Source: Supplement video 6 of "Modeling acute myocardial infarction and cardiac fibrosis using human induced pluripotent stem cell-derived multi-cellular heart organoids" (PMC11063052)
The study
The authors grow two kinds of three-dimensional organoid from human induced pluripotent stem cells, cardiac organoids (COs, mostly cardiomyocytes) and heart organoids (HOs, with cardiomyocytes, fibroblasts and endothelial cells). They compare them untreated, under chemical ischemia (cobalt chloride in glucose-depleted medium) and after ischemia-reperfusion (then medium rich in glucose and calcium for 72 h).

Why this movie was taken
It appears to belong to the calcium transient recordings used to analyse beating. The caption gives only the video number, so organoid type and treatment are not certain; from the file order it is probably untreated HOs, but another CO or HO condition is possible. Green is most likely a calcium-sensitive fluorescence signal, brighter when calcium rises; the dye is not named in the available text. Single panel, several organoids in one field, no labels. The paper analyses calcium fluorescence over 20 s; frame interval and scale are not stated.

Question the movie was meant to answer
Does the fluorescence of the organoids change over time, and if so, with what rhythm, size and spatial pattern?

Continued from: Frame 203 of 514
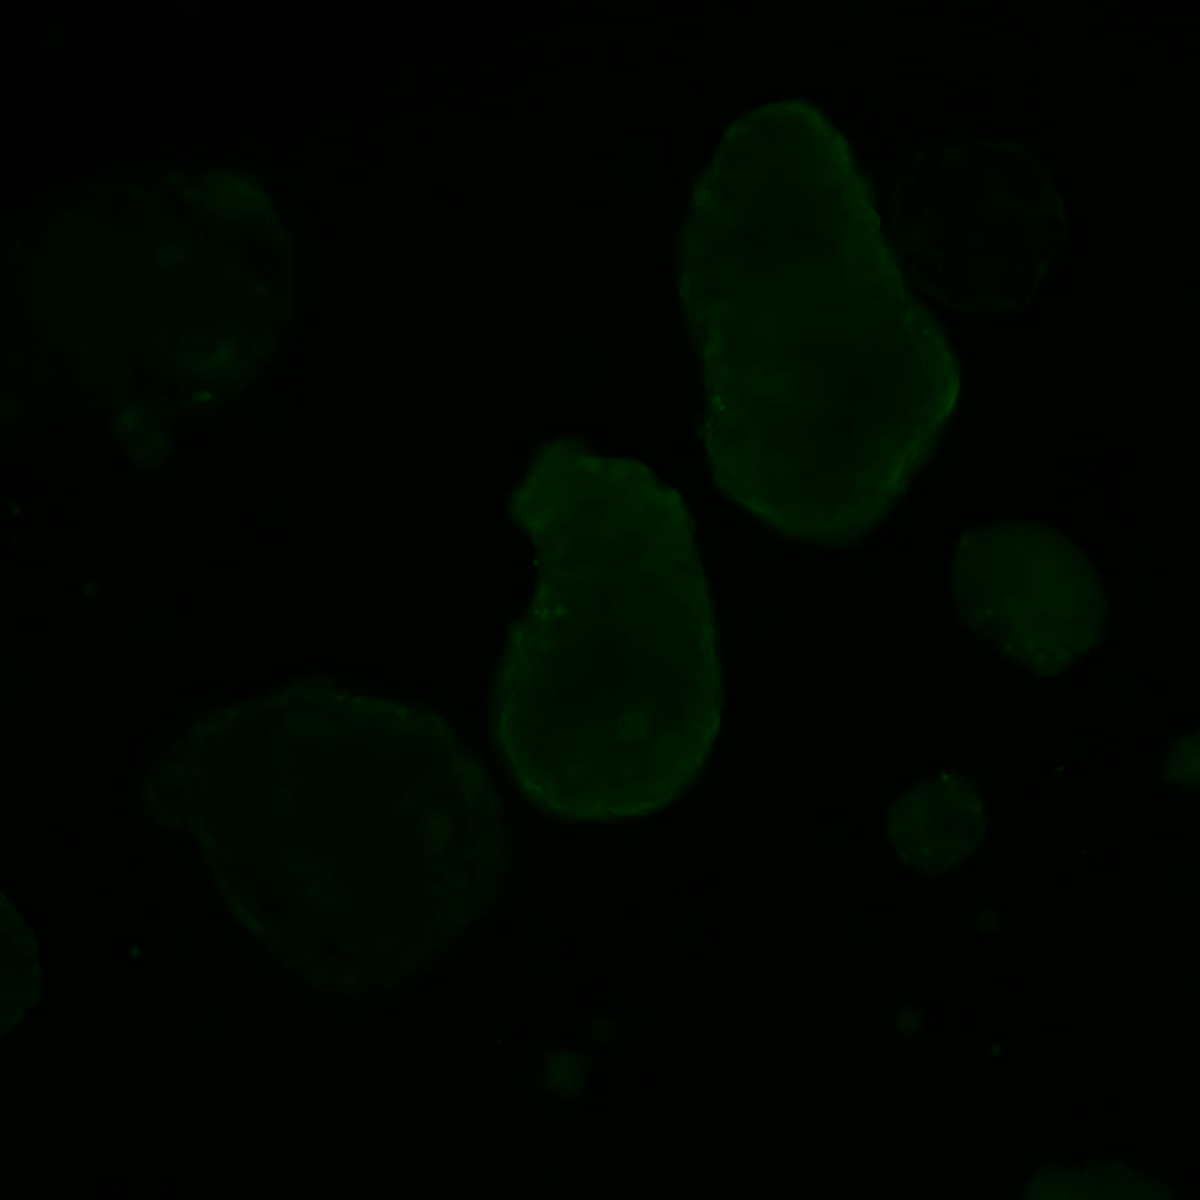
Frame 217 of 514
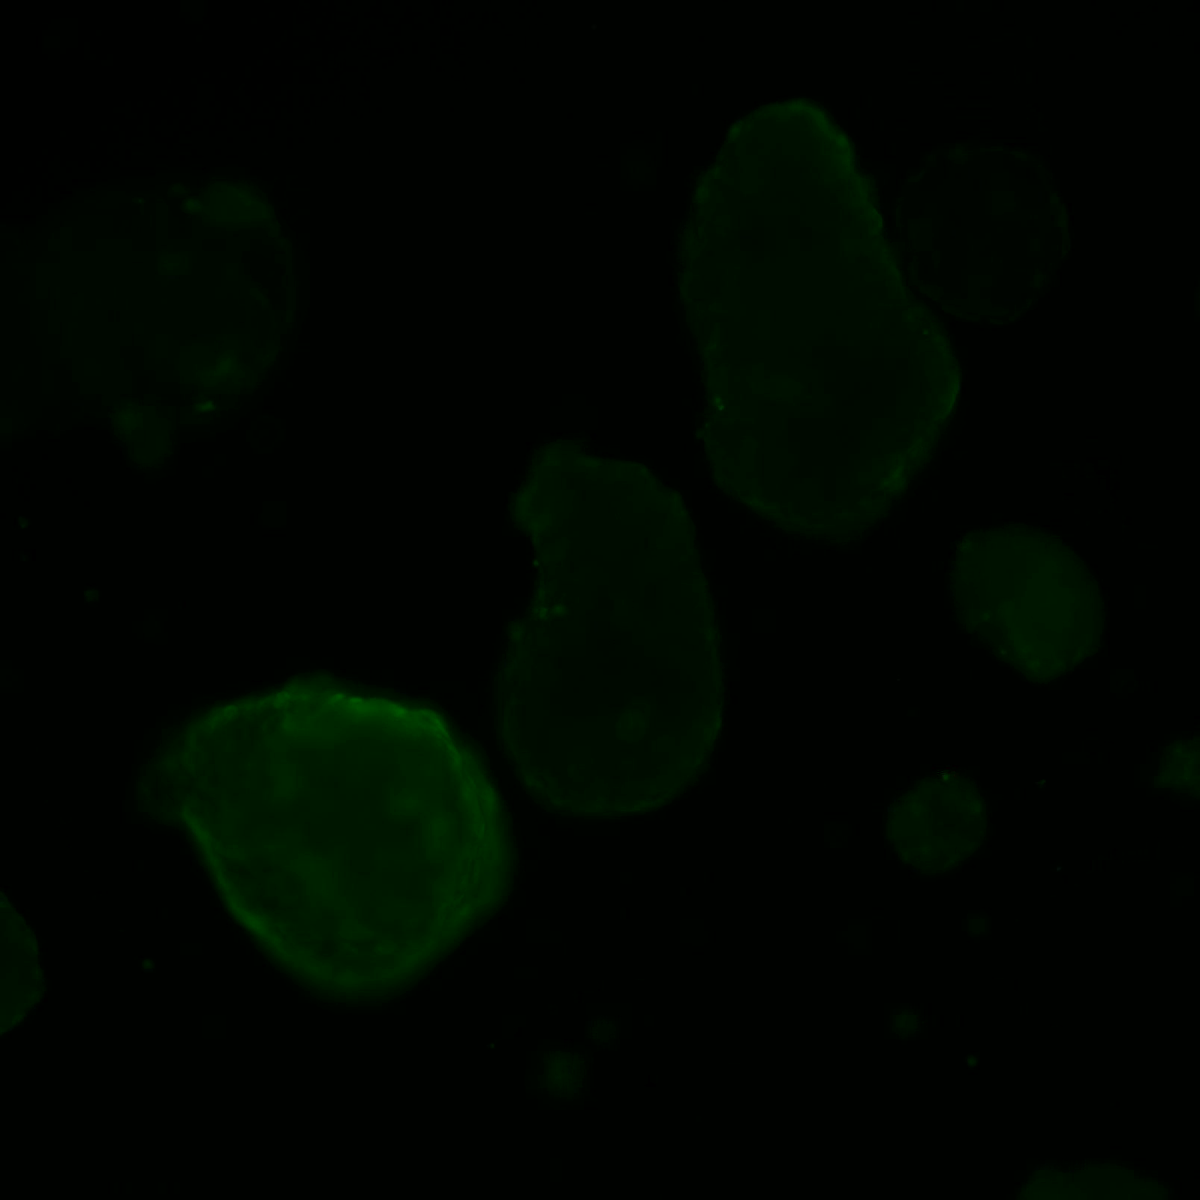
The lower-left organoid fires again, moving from diastole at frame 210 to high calcium across its main body at 217. Its interval of about 39 frames fits its usual pacing, and its upstroke follows the middle organoid's by up to about 15 frames, consistent with their continuing drift. The side lobe again brightens only weakly, as expected of poorly coupled or partly non-myocyte tissue.

The middle organoid is nearly at rest by frame 210, while the upper remains partly raised and falls further by 217. A later upstroke in the upper tissue would explain this without any difference in clearance: the picture barely renews across these beats, and on better sampled beats the middle organoid's calcium stays high slightly longer than the upper one's.

The left-edge organoid fires between frames 203 and 210. It had fired in step with the upper one for five beats and now follows it, weakening the case that those two are linked. The small round right piece also brightens modestly at 210 and fades by 217, consistent with its faster rhythm. The upper-left and larger small round organoids remain silent.

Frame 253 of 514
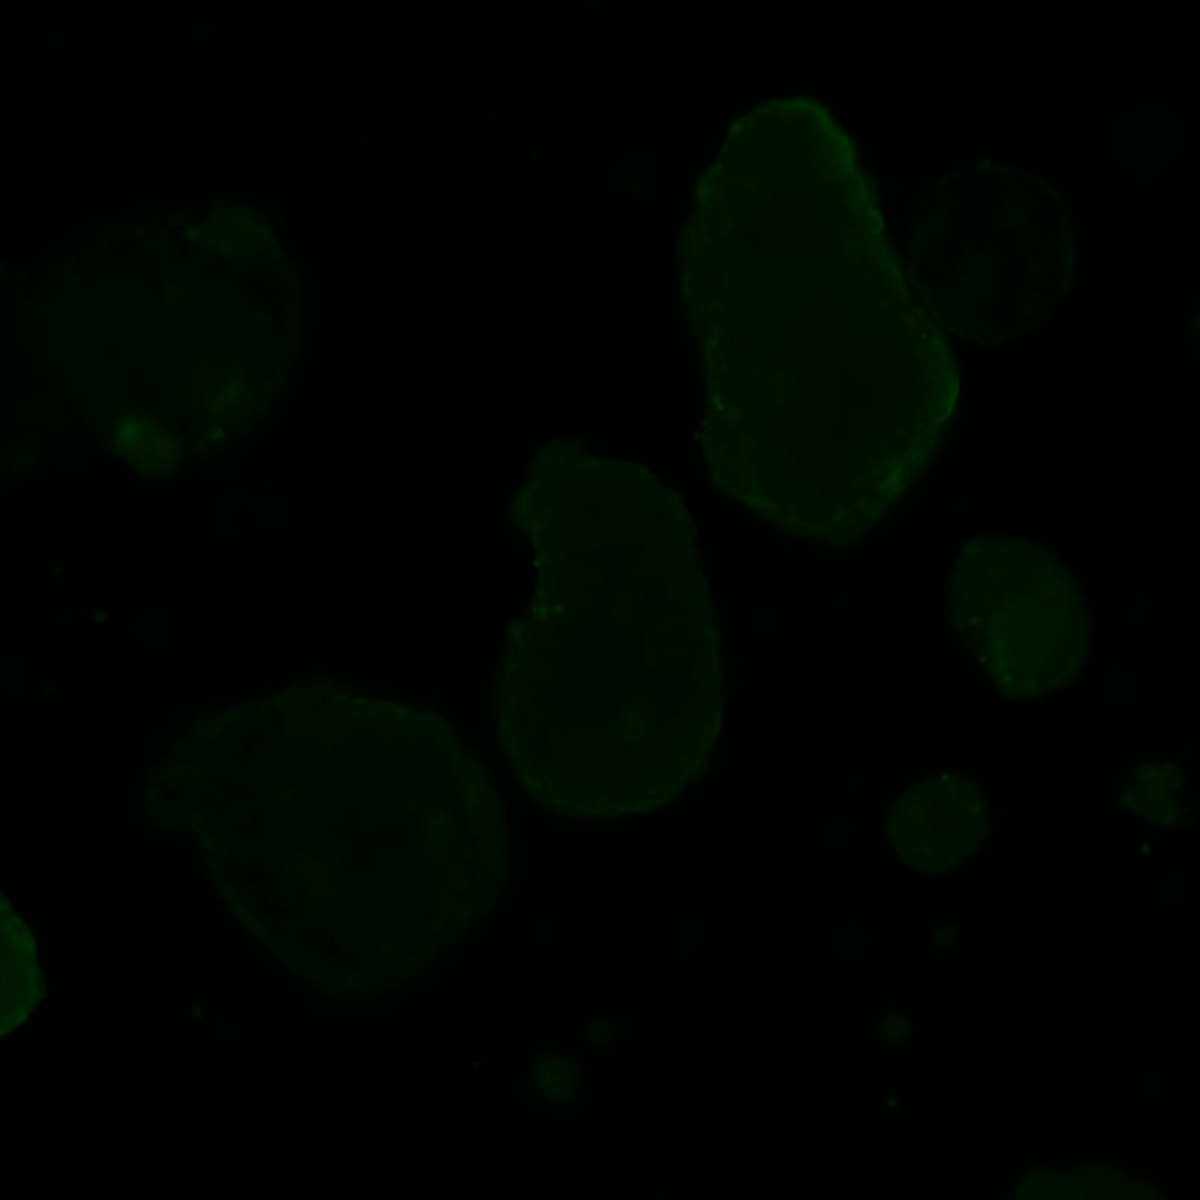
The middle organoid now fires ahead of the upper one after their shared beat, as expected if its faster pacemaker had simply caught up, with no sign of a lasting link. The middle tissue rests at frame 229, is bright by 235 and has largely cleared by 253. The upper organoid rises only between 241 and 247 and is still bright at 253. Their intervals, about 26–34 and 38–46 frames, keep the same ranking.

The lower-left organoid clears most of its calcium between frames 223 and 229 and stays in diastole through 253, so its next beat is due. The small round right piece fires at about 233, and the left-edge organoid between 247 and 253, after the upper one again.

The tiny left piece rises by about frame 247, some 63 frames after its last beat, so its slower pace is sustained. The drifting upper-left organoid has run into it and now carries it along, yet that tissue stays silent. Contact this recent could hardly have built gap junctions: separate cardiomyocyte spheroids have been reported to fuse and fire in synchrony within about seven hours [PMC5929561], so the silence here need not mean inexcitable tissue.

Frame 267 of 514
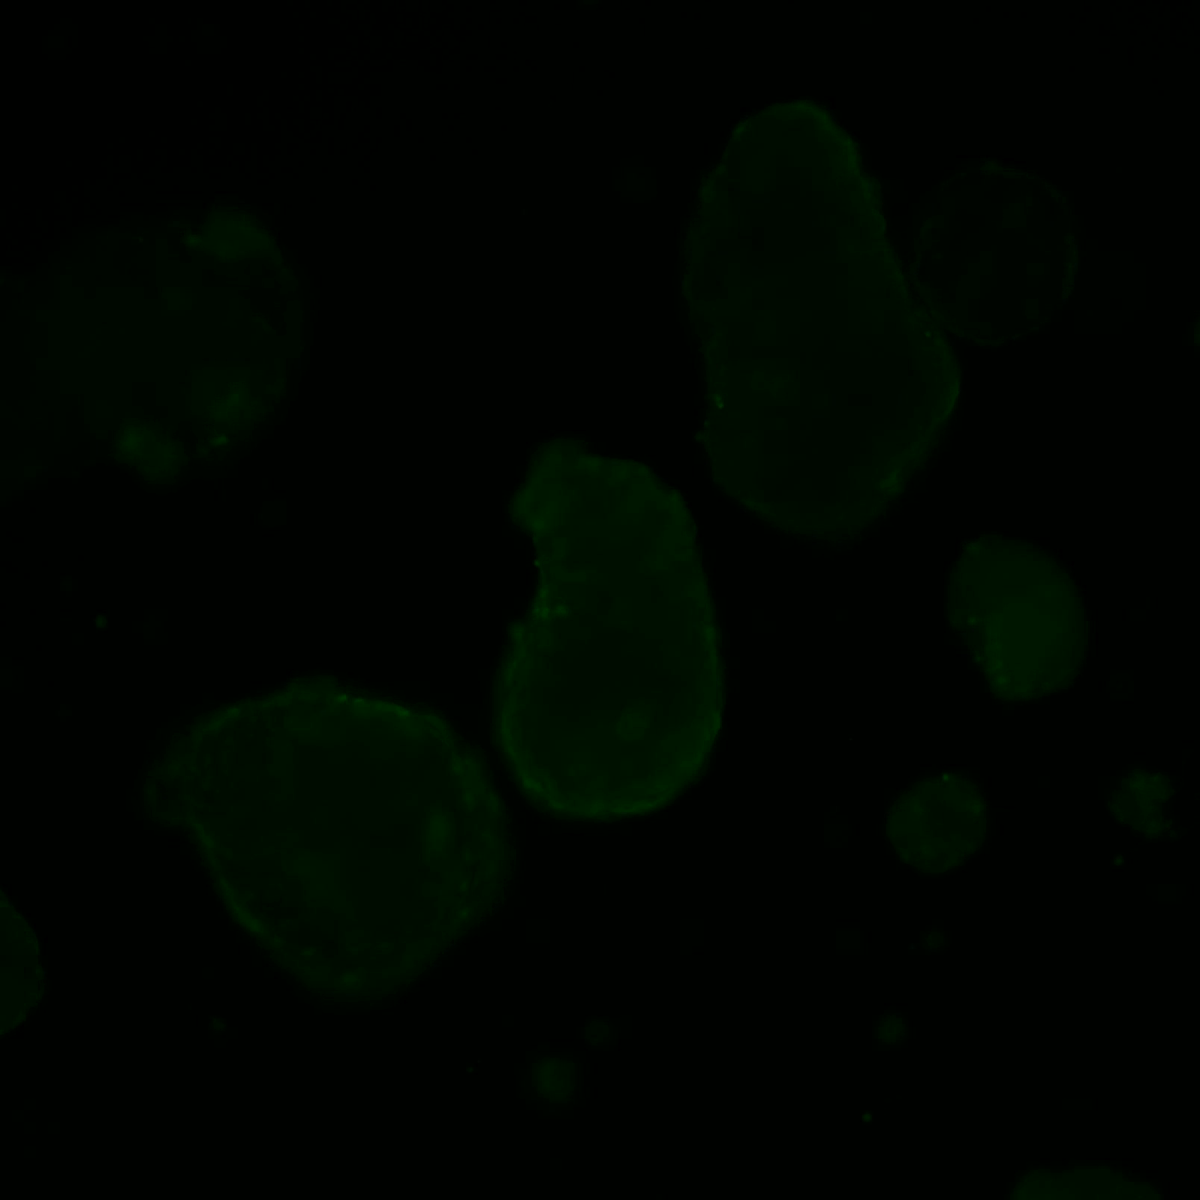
The lower-left organoid fires its overdue beat and clears most of the released calcium before the middle organoid takes its turn. Its main body is diastolic at frame 253, already bright at 258, peaks near 260 and falls steadily toward rest by 267, so fast release and slower removal repeat. The interval of about 39 frames fits its usual rhythm.

The middle organoid rests through frame 265 and is raised across its whole tissue at 267, some 32 frames after its last upstroke. It had been pulling further ahead of the lower-left organoid with each beat; now its next beat follows that organoid's by only 7–14 frames. It has therefore almost gained a full extra cycle, as a faster, uncoupled pacemaker should.

The small round right piece fires at 256–259, almost with the lower-left organoid and some 23–26 frames after its own last beat, so its quick rhythm continues. The upper and left-edge organoids clear their calcium by about 260–265, and the tiny left piece also dims. The upper-left and larger round organoids remain silent.

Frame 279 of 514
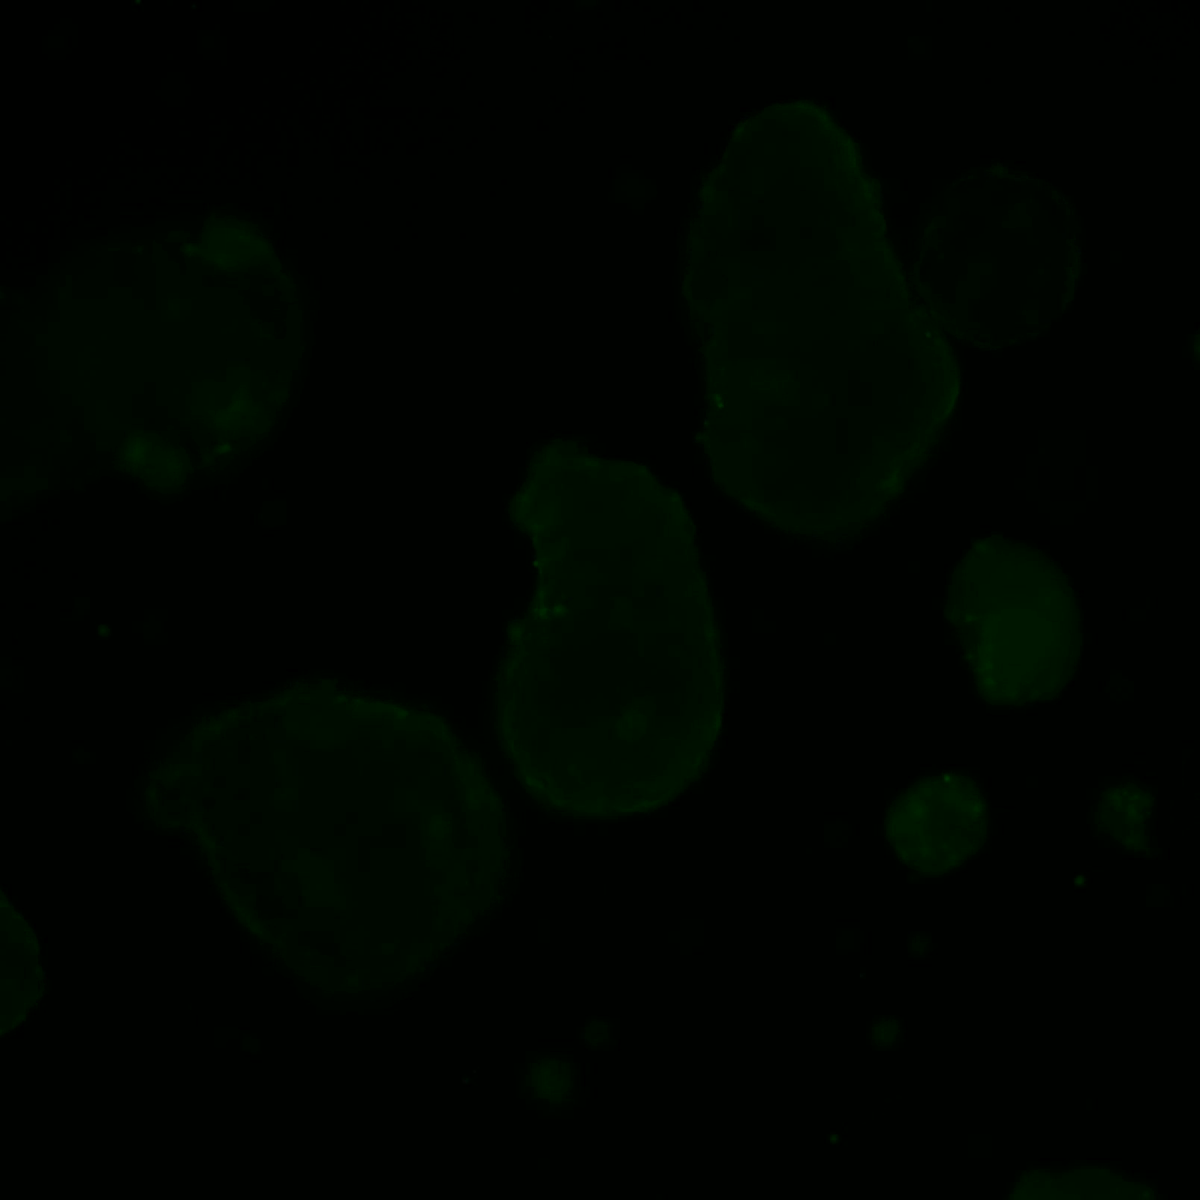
The middle organoid completes its beat while the small round right piece starts one, so calcium release and clearance again run separately in each tissue. The middle organoid's calcium climbs from frame 267 to about 269 and is close to rest by 279, some 12–14 frames after its upstroke, much as in earlier beats. Its apparent plunge by 273 is a jump in the recording, since drifting tissue leaps ahead at the same moment, so the course of this decline says nothing about SERCA or exchanger speed. The lower-left organoid also reaches diastole, by about 273–279, and the middle one's beat does not re-excite it.

The small right piece is still dim at 273 and bright throughout at 279, about 23 frames after its previous upstroke, so its fast pacemaker keeps its pace. The upper organoid remains diastolic 32–38 frames after its last upstroke and should fire soon. The upper-left and larger round organoids remain silent.

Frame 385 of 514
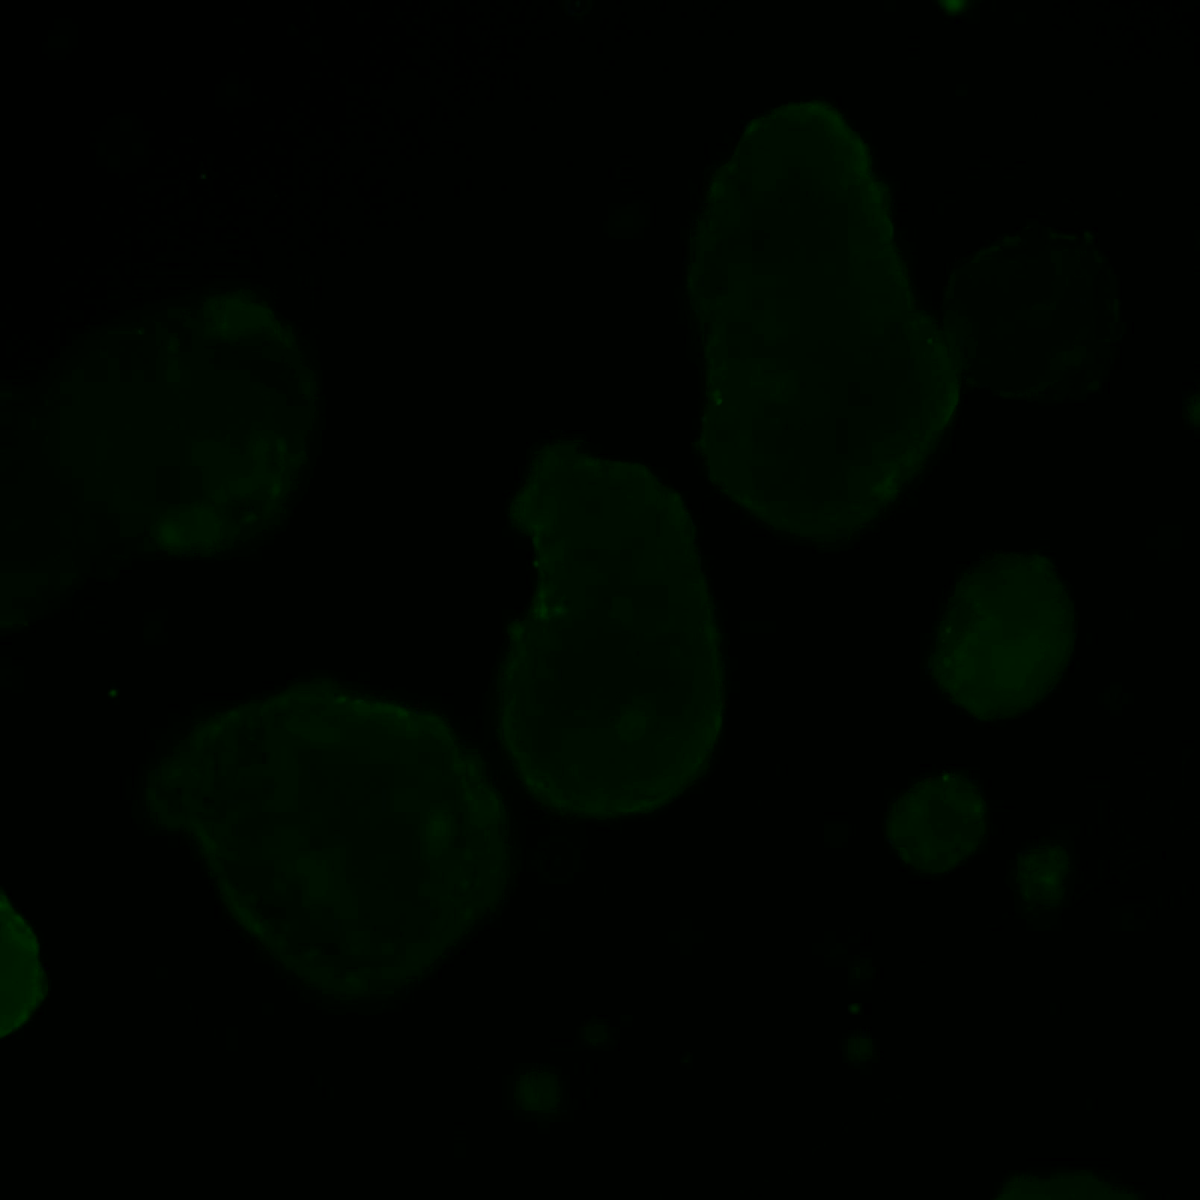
The beating organoids keep their own cycle lengths through about three more rounds, with no obvious rundown of calcium handling: their transients are still bright and the signal still returns to a similar diastolic level. The upper organoid fires at about 287, 329 and 370, the lower-left at 295, 332 and 371, the left-edge at 295, 340 and 384, and the middle one at 298, 332 and 366. Average cycles stay near 41, 39, 44 and 33 frames.

The upper, middle and lower-left organoids come together at 329–332, then the middle one leads at 363–366 and the other two follow at 368–371. The fastest pacemaker thus parts from the others straight after a triple coincidence, which coupling would not allow. The upper and lower-left periods are so close that these two stay nearly in phase.

The small right piece fires at about 306, 329, 348 and 376, still every 23–27 frames or so. The tiny left piece fires at 306 and 366, keeping its slow pace of about 60. The upper-left and larger round organoids stay silent while drifting and turning, which again suggests loose attachment.

